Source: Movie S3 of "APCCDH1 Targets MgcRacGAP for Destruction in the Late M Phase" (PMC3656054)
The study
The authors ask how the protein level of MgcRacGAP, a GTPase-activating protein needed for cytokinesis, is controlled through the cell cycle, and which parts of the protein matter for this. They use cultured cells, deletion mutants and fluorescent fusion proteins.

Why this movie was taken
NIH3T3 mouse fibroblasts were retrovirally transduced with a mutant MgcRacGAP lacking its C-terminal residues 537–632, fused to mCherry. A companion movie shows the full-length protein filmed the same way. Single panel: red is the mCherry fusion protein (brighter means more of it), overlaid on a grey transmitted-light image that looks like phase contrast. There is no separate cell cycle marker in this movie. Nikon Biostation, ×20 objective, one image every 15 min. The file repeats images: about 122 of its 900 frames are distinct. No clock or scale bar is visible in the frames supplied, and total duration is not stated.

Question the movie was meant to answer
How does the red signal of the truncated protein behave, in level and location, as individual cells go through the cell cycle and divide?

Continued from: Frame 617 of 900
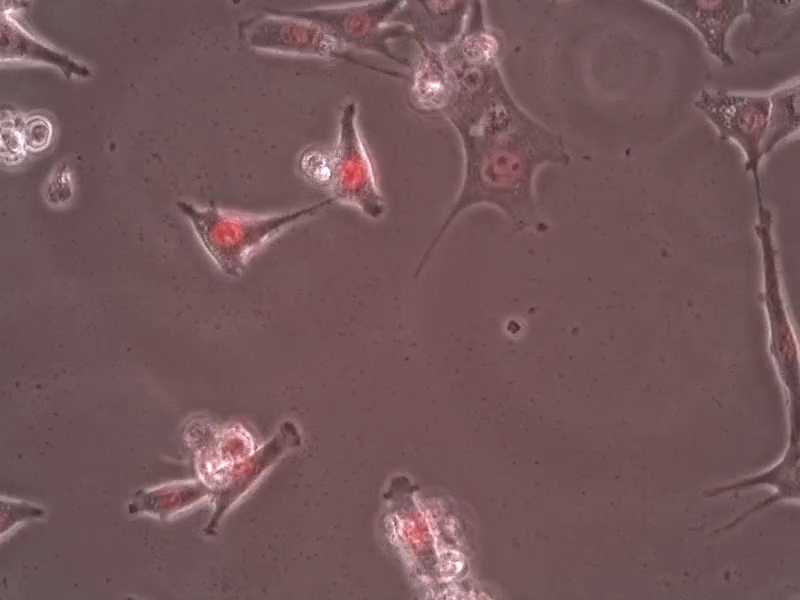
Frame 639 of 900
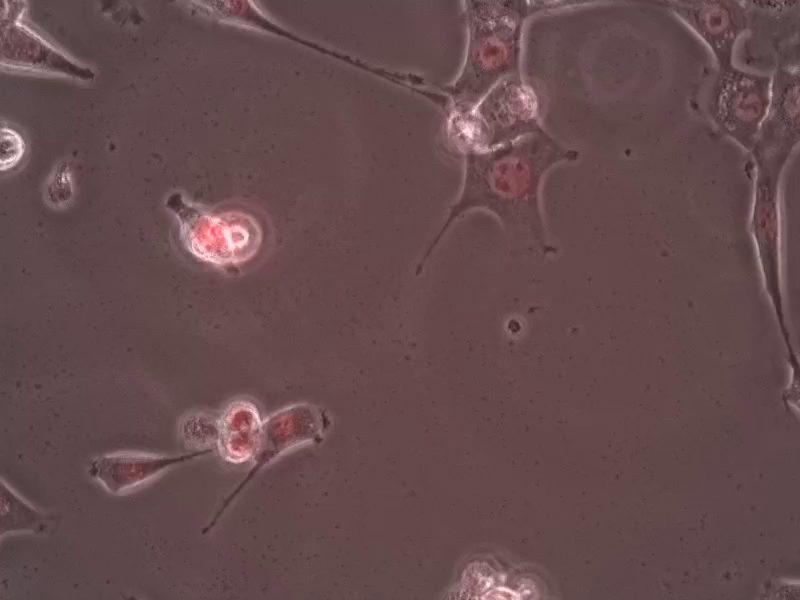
The rounded partner in the chain's lower pair completes its division. Its two lobes, one of them blurred at first, become two equally round daughters, each with a compact mCherry patch, and stay pressed together for the whole interval of about 45 minutes. Both daughters inherit the truncated protein, and the compact patches suggest nuclear re-import. The lowest cell's daughters, which arose earlier, move apart, one drawing out a thin tail, and both keep nuclear mCherry close to the level of their dim mother.

In the upper pair, the top cell rounds up within one image step, and its mCherry fills part of the body around a darker area. It then ends up against its partner, which has also contracted, probably because the shortening link pulled the less attached cell across. This could be mitotic entry or lost adhesion; their overlap hides any furrow and makes the strong signal unreliable as a measure of protein level.

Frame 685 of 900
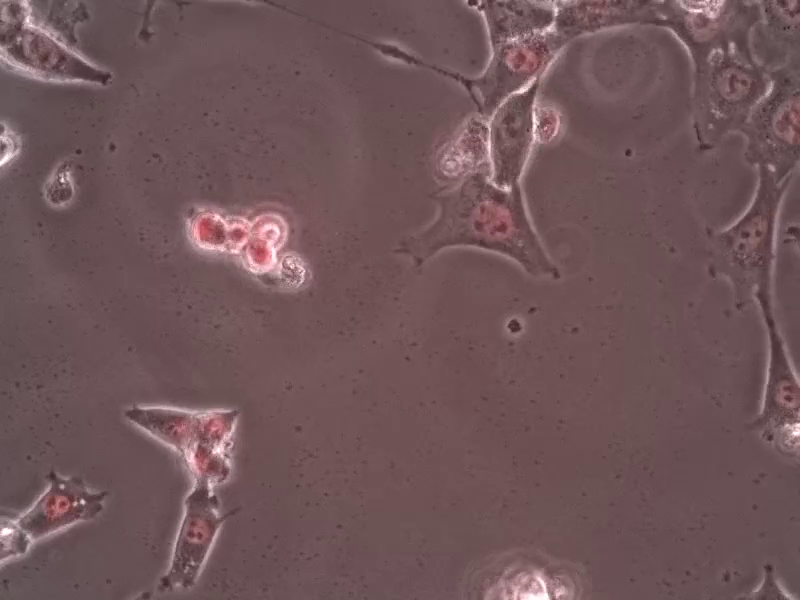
The upper pair, already rounded and overlapping, probably divides, which favours mitotic entry over simple loss of adhesion. Over roughly 75–90 minutes its tangled mass gives way to a brilliant refractile ball and then, within one image step, opens into a row of labelled round lobes. Four lobes would fit both cells cleaving almost together, as sisters from the earlier neighbour's division might, but the overlap hid the furrows and one lobe is much smaller. A bleb, a fragment or uneven cleavage therefore remains possible until these bodies re-spread. All carry strong mCherry, although rounding exaggerates it.

In the lower group, the earlier daughters lose their long extensions within one step and draw in against the newly divided pair, probably by contracting along poorly anchored processes. They then re-spread over about an hour. Four labelled nuclei can now be made out, three crowded together and one in an elongated cell below. Both divisions in the lower pair thus appear to have given mononucleate daughters that keep the truncated protein. Their dimmer signal after spreading fits flattening at least as well as degradation.

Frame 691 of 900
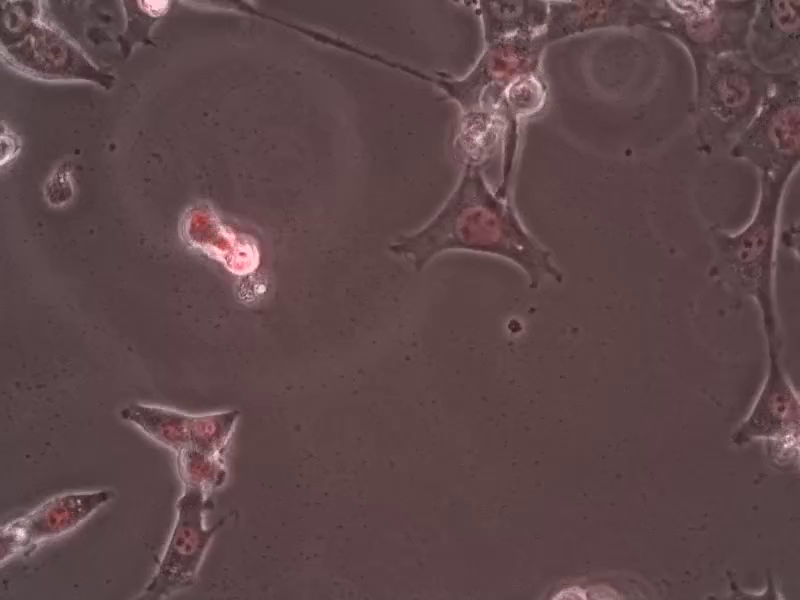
The four labelled lobes of the upper pair draw together instead of spreading, packing within one image step into a short, refractile row. Fewer lobes can now be told apart, so they could be overlapping new daughters that are still poorly attached. Equally, the small lobe may have been a bleb that was reabsorbed. My suggestion that both cells divided therefore remains unconfirmed. Their mCherry stays strong, with no sign of sudden loss.

The narrow, dim cell bridging the upper cluster and the broad cell collapses to a thin dark strand in the same step. A refractile round body sits at its upper end, probably its retracted cell body, although the small round body formerly beside it could have moved there. The broad cell below is pulled into a three-pronged shape, consistent with tension between its adhesions, and keeps its nuclear signal.

In the lower group, re-spreading makes two nuclei clearer side by side, with no distinct boundary between them, and all four remain labelled.

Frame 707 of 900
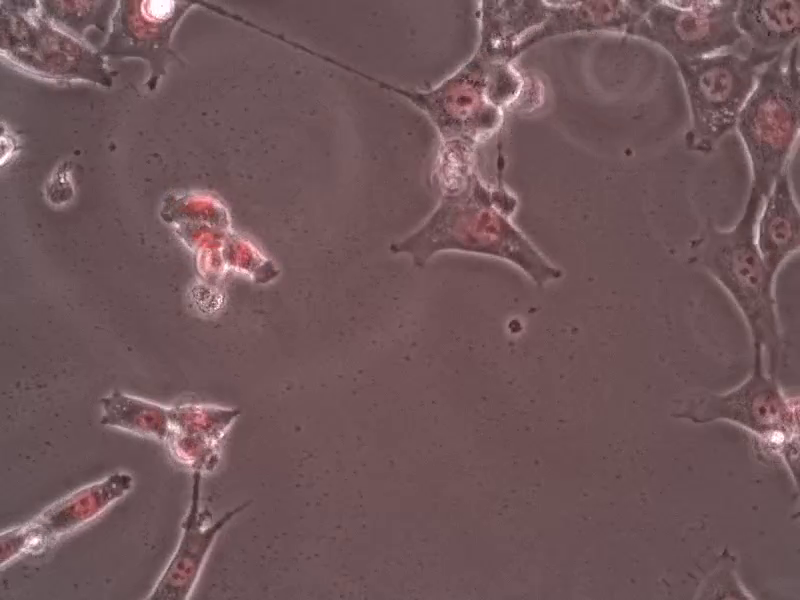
The upper pair's daughters are beginning to re-attach, which strengthens the case that both cells divided. Within about half an hour (two image steps), the packed row opens into what look like four labelled bodies: the two outer ones push out flat, dark lamellae in opposite directions, while the inner two stay rounder and overlapping. The body I thought might be a bleb is therefore more likely a daughter, though the crowding still hides one boundary. Their mCherry is strong and gathered into compact patches, as expected if the truncated protein survives mitotic exit and returns to nuclei.

In the lower group, the two side-by-side nuclei move apart across a narrowing waist, supporting separate mononucleate daughters. The elongated cell crawls away, drawing its link into a thin tether, and all four keep nuclear signal.

The collapsed bridging cell's strand thins further and a dark knob gathers beside the broad cell. Rounded, bleb-like bulges at its upper end suggest continuing retraction or possibly death.

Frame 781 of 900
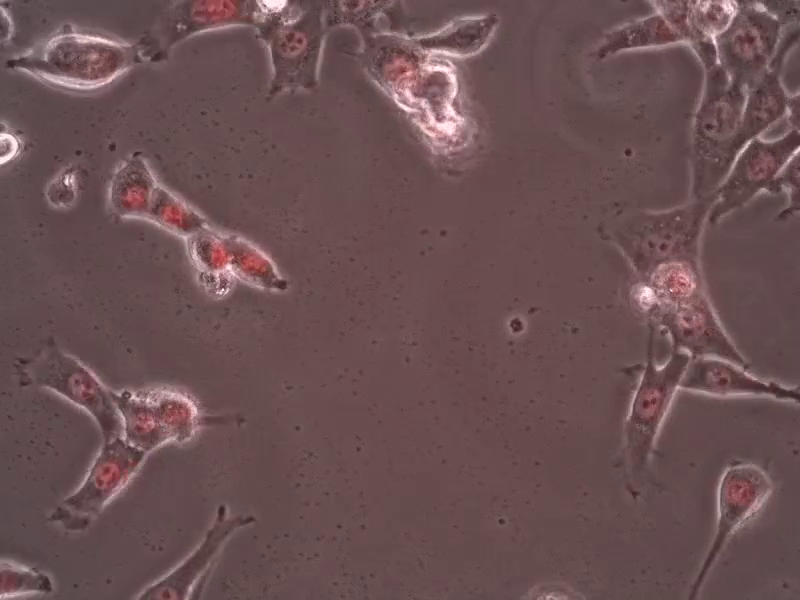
The upper pair's daughters re-spread into a four-cell chain over this interval of roughly 2.5 hours, settling the doubt that both cells divided. Each shows one compact mCherry patch. More than three hours after cleavage these stay bright in spreading cells, so rounding alone cannot explain the signal, and the truncated protein again persists after mitotic exit.

In the central cluster, the bridging cell's strand first thickens, which weakens my suggestion that it was dying. Then the broad cell and its neighbours lose their spread shapes within one or two image steps, and the long process attached to them disappears. They probably recoiled together when anchorage failed. One regains a spread body with nuclear mCherry; the others stay refractile, with no furrow resolved.

At the side cluster, a labelled cell rounds with diffuse signal, then probably splits and re-spreads within about an hour, though the field edge hides confirmation. The lower group loses its tether to the elongated cell and gains another labelled cell that crawls in, so its four nuclei are no longer the original four daughters.

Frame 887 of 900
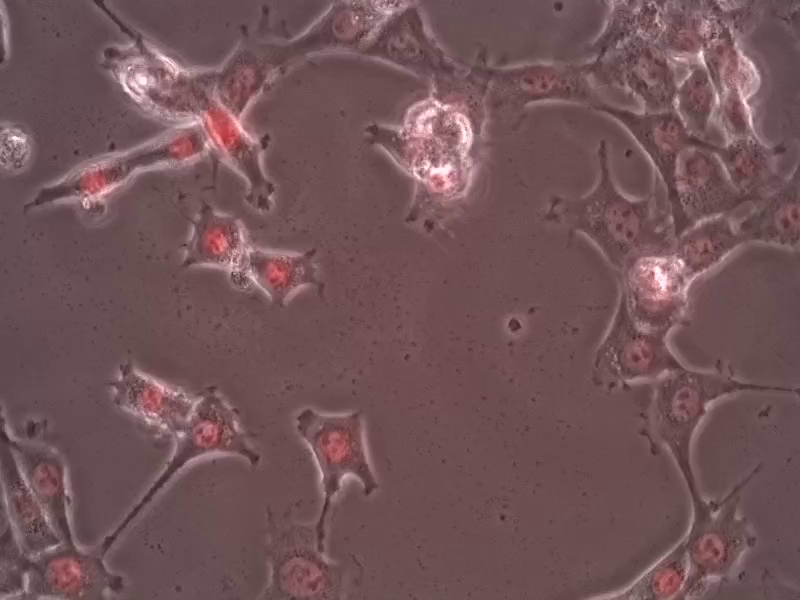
The upper pair's four daughters pull their chain into two pairs, and all keep the truncated protein well into their next interphase. Over this interval of roughly 3.5 hours, the middle link stretches for most of the first half and then parts, after which both pairs draw in compactly, as expected when tension is released. One pair then elongates until it touches the very bright cell, while the other spreads short protrusions. About seven hours after cleavage, each daughter still has one bright, nucleus-like mCherry patch. Flattening has not erased it, so abrupt early-G1 destruction looks unlikely; slow turnover offset by retroviral expression remains possible.

Beside the bright cell, the spindle-shaped neighbour stays round for about an hour with its mCherry diffuse, then breaks into vigorously blebbing lobes and returns to a single elongating body. A dividing cell in the companion full-length movie blebs just as strongly at cleavage, so mitosis with a failed or hidden furrow is plausible; temporary loss of adhesion remains possible because no daughter pair appears. The central cluster stays largely refractile, with no resolved division, while migrating fibroblasts link into a network around it, their nuclei still labelled.

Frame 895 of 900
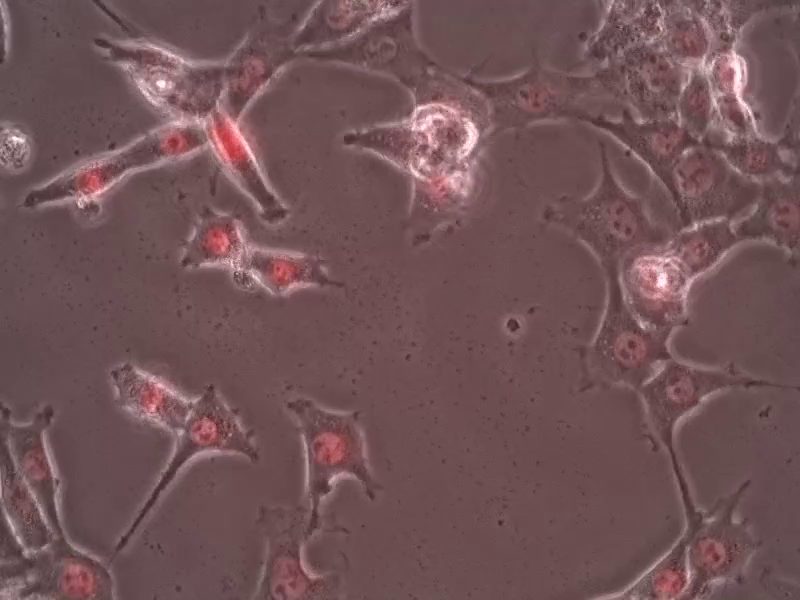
Over this single image step, about 15 minutes, the fibroblasts only remodel their adhesions, and the truncated protein stays nuclear. The very bright cell gives up its forked end and narrows into a spindle with one blunt tip. Its mCherry patch lengthens along the same axis, probably because the narrowing cell squeezes its nucleus, so this is a shape change rather than redistribution.

Beside it, the neighbour that had rounded and blebbed flattens further and extends a process, with no second cell emerging. It either lost adhesion for a while or failed to complete a division, and overlap could still hide a daughter.

The two isolated daughters remain attached. One drops its side protrusions and tapers to a point, yet both nuclei keep strong mCherry and dark nucleolus-like spots. One more step adds little time, but still shows no G1 clearance. In the companion movie, full-length protein falls to near background in daughter nuclei within about two hours and returns after four to five hours, so residues 537–632 are probably needed for that loss.

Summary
MgcRacGAP normally acts in cytokinesis with MKLP1 and Ect2, as known from other work. Here, NIH3T3 fibroblasts carry an mCherry fusion lacking residues 537–632. In interphase it concentrates in nuclei, leaving dark nucleolus-like spots. As cells round for mitosis it spreads through the cell, presumably because the nuclear envelope breaks down. It then re-gathers in compact, nucleus-like patches in the daughters.

By nominal time (about 2 minutes per movie frame, about 30 hours in all), divisions occurred near 4 hours (frames 91–175), 7 hours (two cells, one dim, 175–227) and 8–9 hours (two cells, 227–271), with a probable one near 12 hours (355–377). The chain's lower pair divided near 19 and 20.5 hours (565–617), the upper pair near 22.5 hours (639–685; four daughters later spread, 707–781), and a cell at the field edge probably near 24 hours (707–781). Three lineages could be followed from one mitosis to the next, over about 14–15 hours. Between divisions the cells crawled, pulled on neighbours, lost contacts and re-spread, and the population grew. The abrupt displacements were local recoils; no image step shows the field-wide jump that a gap of an hour would leave.

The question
Location is fairly clear: the protein is nuclear in interphase, diffuse in rounded mitotic cells, inherited by both daughters and nuclear again (91–175, 175–227, 227–271). No midzone or midbody signal was resolved, but coarse sampling and resolution could hide it. Level shows no abrupt loss after division: the first daughters kept most of their dim nuclear signal for hours (121–429), and the upper pair's four daughters stayed bright for about seven hours after cleavage (677–887). The companion movie of the full-length protein, filmed the same way, differs sharply: in a daughter pair that could be measured, nuclear signal fell to near background within about two hours of cleavage and returned after four to five hours. The deleted region is therefore probably needed for the early-G1 loss, though the two movies cannot say whether it is the destruction signal itself. Rounding, flattening, uneven transgene dose, continued synthesis and the missing cell cycle marker still prevent measuring turnover.

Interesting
Two bright nuclei stayed together in one apparent cytoplasm (frames 325–565). Before that, the brightest cell rounded, its mCherry became diffuse, it opened into two lobes that settled back together, and two patches then re-formed (151–271). This sequence fits failed cytokinesis, perhaps from a dominant-negative effect of the truncation, but neighbours hid the furrow and cell fusion is not excluded. I am fairly sure the cell was binucleate, less sure of the cause. Another cell rounded, blebbed and stayed single (781–895). Membrane and DNA labels, and binucleation rates against full-length and mCherry-only cells, would test it.

Fibroblasts often rounded and re-spread without dividing, and recoiled when links parted (69–91, 271–325, 377–429). Excess fusion protein might disturb Rho/Rac balance, but sparse culture and weak adhesion are equally plausible. The same controls, with Rac/RhoA sensors and firmer substrates, could separate these. I am confident of the behaviour, not of its cause.

The upper pair, sisters by tracing, divided nearly together (639–685), which suits shared inherited timing; the lower pair, from different mothers, divided about 1.5 hours apart (565–617), so chance remains possible. Continuous tracking with a nuclear label and FUCCI, comparing sisters with unrelated neighbours, would test it.

